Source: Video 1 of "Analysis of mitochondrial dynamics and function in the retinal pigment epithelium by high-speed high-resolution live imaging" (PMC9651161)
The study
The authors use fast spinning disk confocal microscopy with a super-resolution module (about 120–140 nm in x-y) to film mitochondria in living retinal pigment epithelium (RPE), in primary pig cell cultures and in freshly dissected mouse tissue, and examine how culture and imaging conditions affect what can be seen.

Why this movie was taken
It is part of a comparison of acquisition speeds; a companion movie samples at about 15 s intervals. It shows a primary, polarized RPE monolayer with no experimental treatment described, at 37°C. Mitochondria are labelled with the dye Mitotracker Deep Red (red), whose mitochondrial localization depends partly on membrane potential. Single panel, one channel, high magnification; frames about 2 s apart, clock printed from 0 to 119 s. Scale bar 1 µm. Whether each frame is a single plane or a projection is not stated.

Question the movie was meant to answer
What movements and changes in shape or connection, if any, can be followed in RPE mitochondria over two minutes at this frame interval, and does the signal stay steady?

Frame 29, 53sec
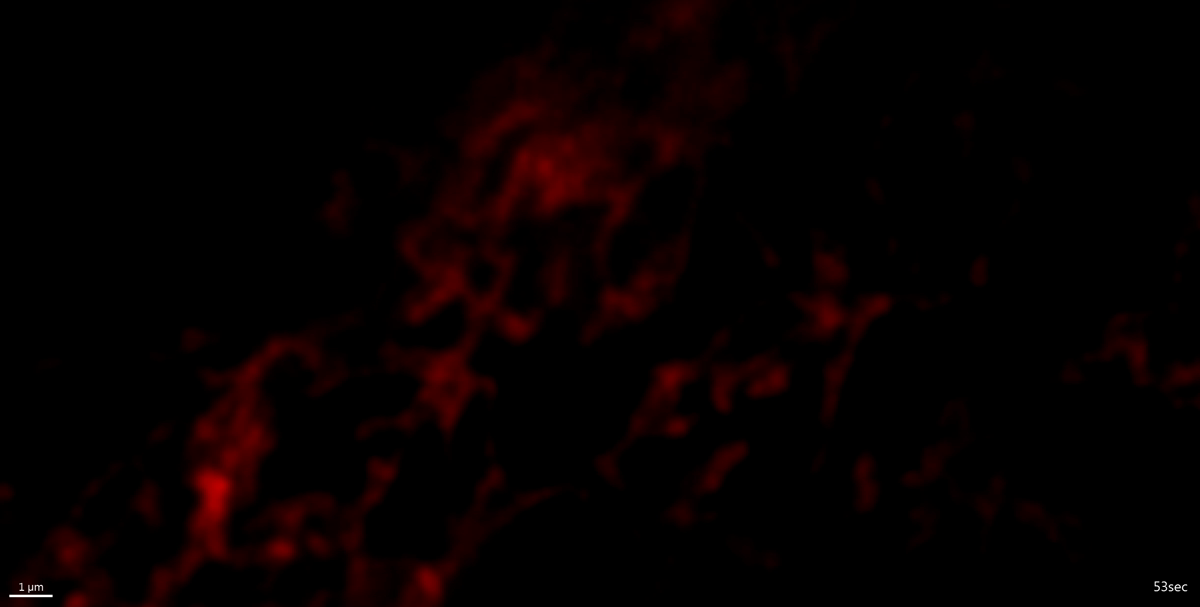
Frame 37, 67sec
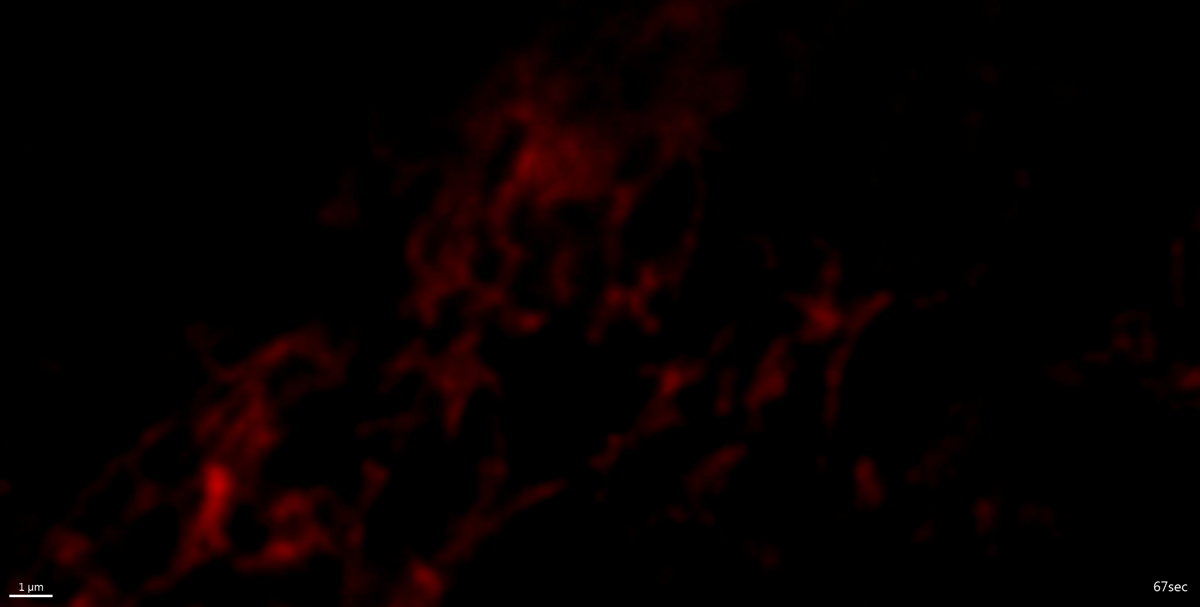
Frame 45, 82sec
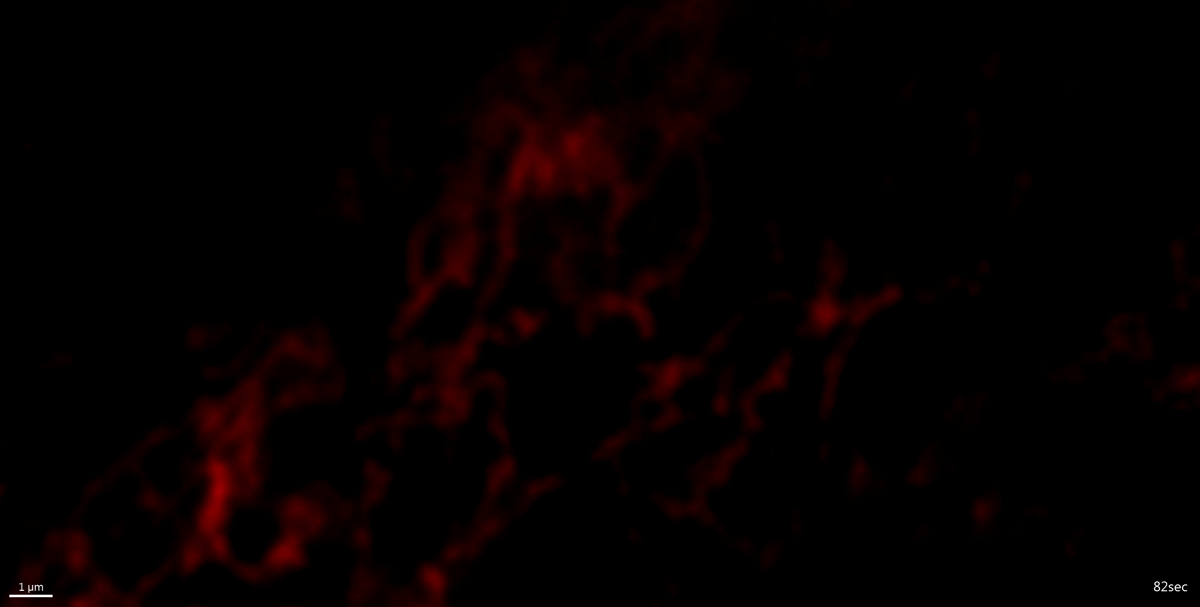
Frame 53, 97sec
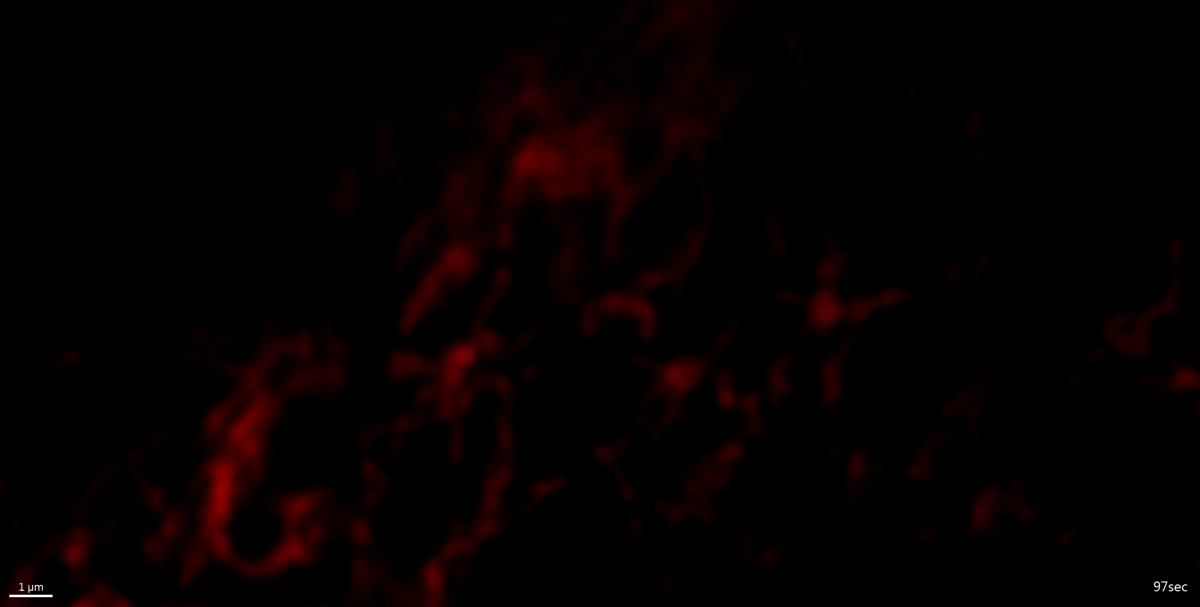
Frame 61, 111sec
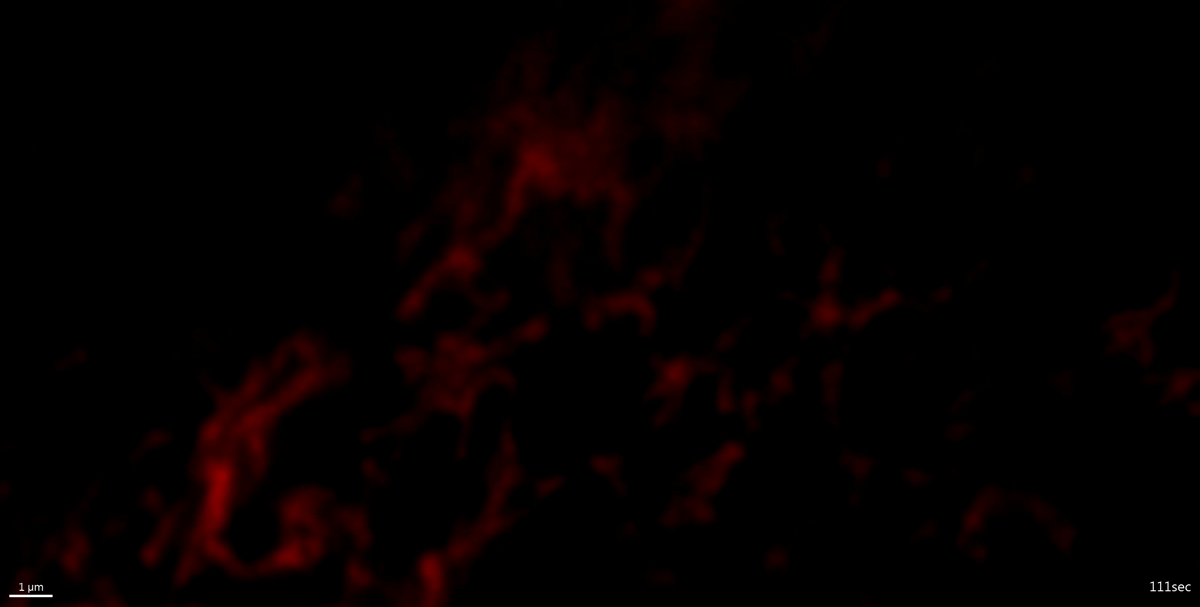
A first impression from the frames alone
Mitochondria mould into a smooth cup around a round unlabelled space. Seen: the dark space beside the bundle is irregular early on. From about 58-60 s it becomes round and sharply bounded, roughly 1 µm across. The foot of the bundle and the neighbouring mitochondrion then form a smooth U around it, kept through about 104-108 s, while nearby contacts change every few seconds. Established: RPE cells contain melanosomes, phagosomes and lysosomes of about this size, and RPE mitochondria contact such organelles. Inference: an unlabelled organelle may have arrived or grown here and be mechanically bending, or be tethered to, mitochondria. A chance gap would be expected to lose its round outline quickly.

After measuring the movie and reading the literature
Mitochondria curve around a round, dark space
In one cultured eye pigment cell, mitochondria line a smooth, dark, round space about 1.4 µm wide for roughly a minute, but a same-sized opening was there from the start and similarly long-lived round openings in another movie were mostly filled with ordinary cell interior, so a hidden organelle is not shown.

What could not be done comes first: nothing in Movie 1 labels the inside of the gap, so an organelle cannot be confirmed, and the one indirect test available came out against needing one.

The cup itself is real. From about frame 45 to 62 the foot of the bright bundle and its right-hand neighbour line a round gap 1.4-1.5 µm wide with an almost fixed centre. Its history differs from the first reader's. A bay of the same size lies there from frame 1, open and less round. Dim mitochondrial signal spreads across it in frames 17-31. It clears at about frame 32 and widens from 1.20 to 1.47 µm, mostly because its floor and right wall retreat. The edges are set from the local rim, which keeps its brightness, so bleaching does not produce the widening.

Within Movie 1 the site stands out: at four thresholds it is the only one, of 18, 12, 5 and 5 distinct sites, with five or more consecutive round frames. Its rim is steadier than 96% of brightness-matched rings in frames 48-62, though ordinary in frames 1-17. It was chosen after viewing.

Across movies it is less special. In Movie 4, 3 of 20 gaps were round for five or more samples, one for about 72 s, and Movie 3 has one weaker case. Movie 4 also shows what is inside such gaps: 4 of the 6 tested were rich in ER dye, one was intermediate and one was empty. The empty one is a mitochondrial ring about 2.2 µm wide. So rings around spaces free of these dyes do occur, but round and lasting gaps more often held ER-rich cell interior in this small sample. Movie 5 is not decisive: lysosomes sat in a minority of small round holes. Movie 2 gave no sustained case, at slow sampling.

I therefore put an ordinary gap bounded by moving mitochondria first (about 0.5) and a soft or overlain unlabelled body second (about 0.38). Arrival of an object at 58 s is contradicted. Bending and tethering are untested.

The source paper uses this movie for fission, fusion and bleaching and does not mention the cup. Contacts of RPE mitochondria with melanosomes and phagosomes are known from electron microscopy. What remains new is a single live example without a known partner; transmitted light and z-stacks would decide it.

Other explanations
A. A roughly spherical unlabelled body (melanosome, phagosome, lipid droplet, endolysosome or vacuole) present throughout, overlain by a tubule in frames 17-31; about 0.38. For: fixed centre, late roundness, steadier rim; one Movie 4 ring about 2.2 µm wide encloses a space without Mitotracker, GCaMP or ER dye (ER at 30th-37th percentile). Against: same-sized open bay at the start, filling, widening by 0.27 µm; 4 of 6 Movie 4 holes contain ER dye. Arrival at 58 s is contradicted by frame 1; a rigid granule would not widen.
B. Focal or z drift through a fixed structure; about 0.08 alone. For: plane or projection unstated. Against: no sharpness jump.
C. A single ring or cup mitochondrion after loss of potential; <0.03. Against: rim made from bundle foot plus neighbour; no globular shortening seen.
D. Bleaching or threshold artefact; <0.03. Against: local-rim edges and four thresholds agree.

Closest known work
Nearest: PMC11240580 (opened, passages), RPE mitochondria contact melanosomes and phagosomes in fixed electron microscopy, more so 6 h after light onset. Same: the proposed partners. Differs: fixed, no cup. What is left as new: one live, unexplained cup in one movie, with no partner seen.
PMC9651161 (source, opened): same movie; lysosome and ER contacts, not this cavity.
PMC12440881 (opened, passages): review; melanosome-mitochondria contacts in RPE.
PMC5762872 (opened, passages): uncoupled mitochondria form cups, vases and rings; drug-treated single mitochondria.
PMC4247758 and PMC12130655: abstract openings only.
Searches covered titles and abstracts only.

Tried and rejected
Largest inscribed circle jumps to the neighbouring open space in frames 15-27; replaced by local-rim fits. First tracking script failed; rewritten, then replaced by distinct-site counts at four thresholds. Stability against all bright pixels replaced by brightness-matched rings. Movie 5: LysoTracker in 17% of 40 round holes v 6% of 260 irregular and 5% of random sites; repeats of one hole are not independent and holes are about 0.4 µm, so not decisive. Whole-field registration gave a 10 px shift, not matched by the gap's nearly still left edge. My first conclusion favoured an unlabelled body (0.5); the Movie 3 and 4 site counts and the ER-Tracker test moved it to second place.

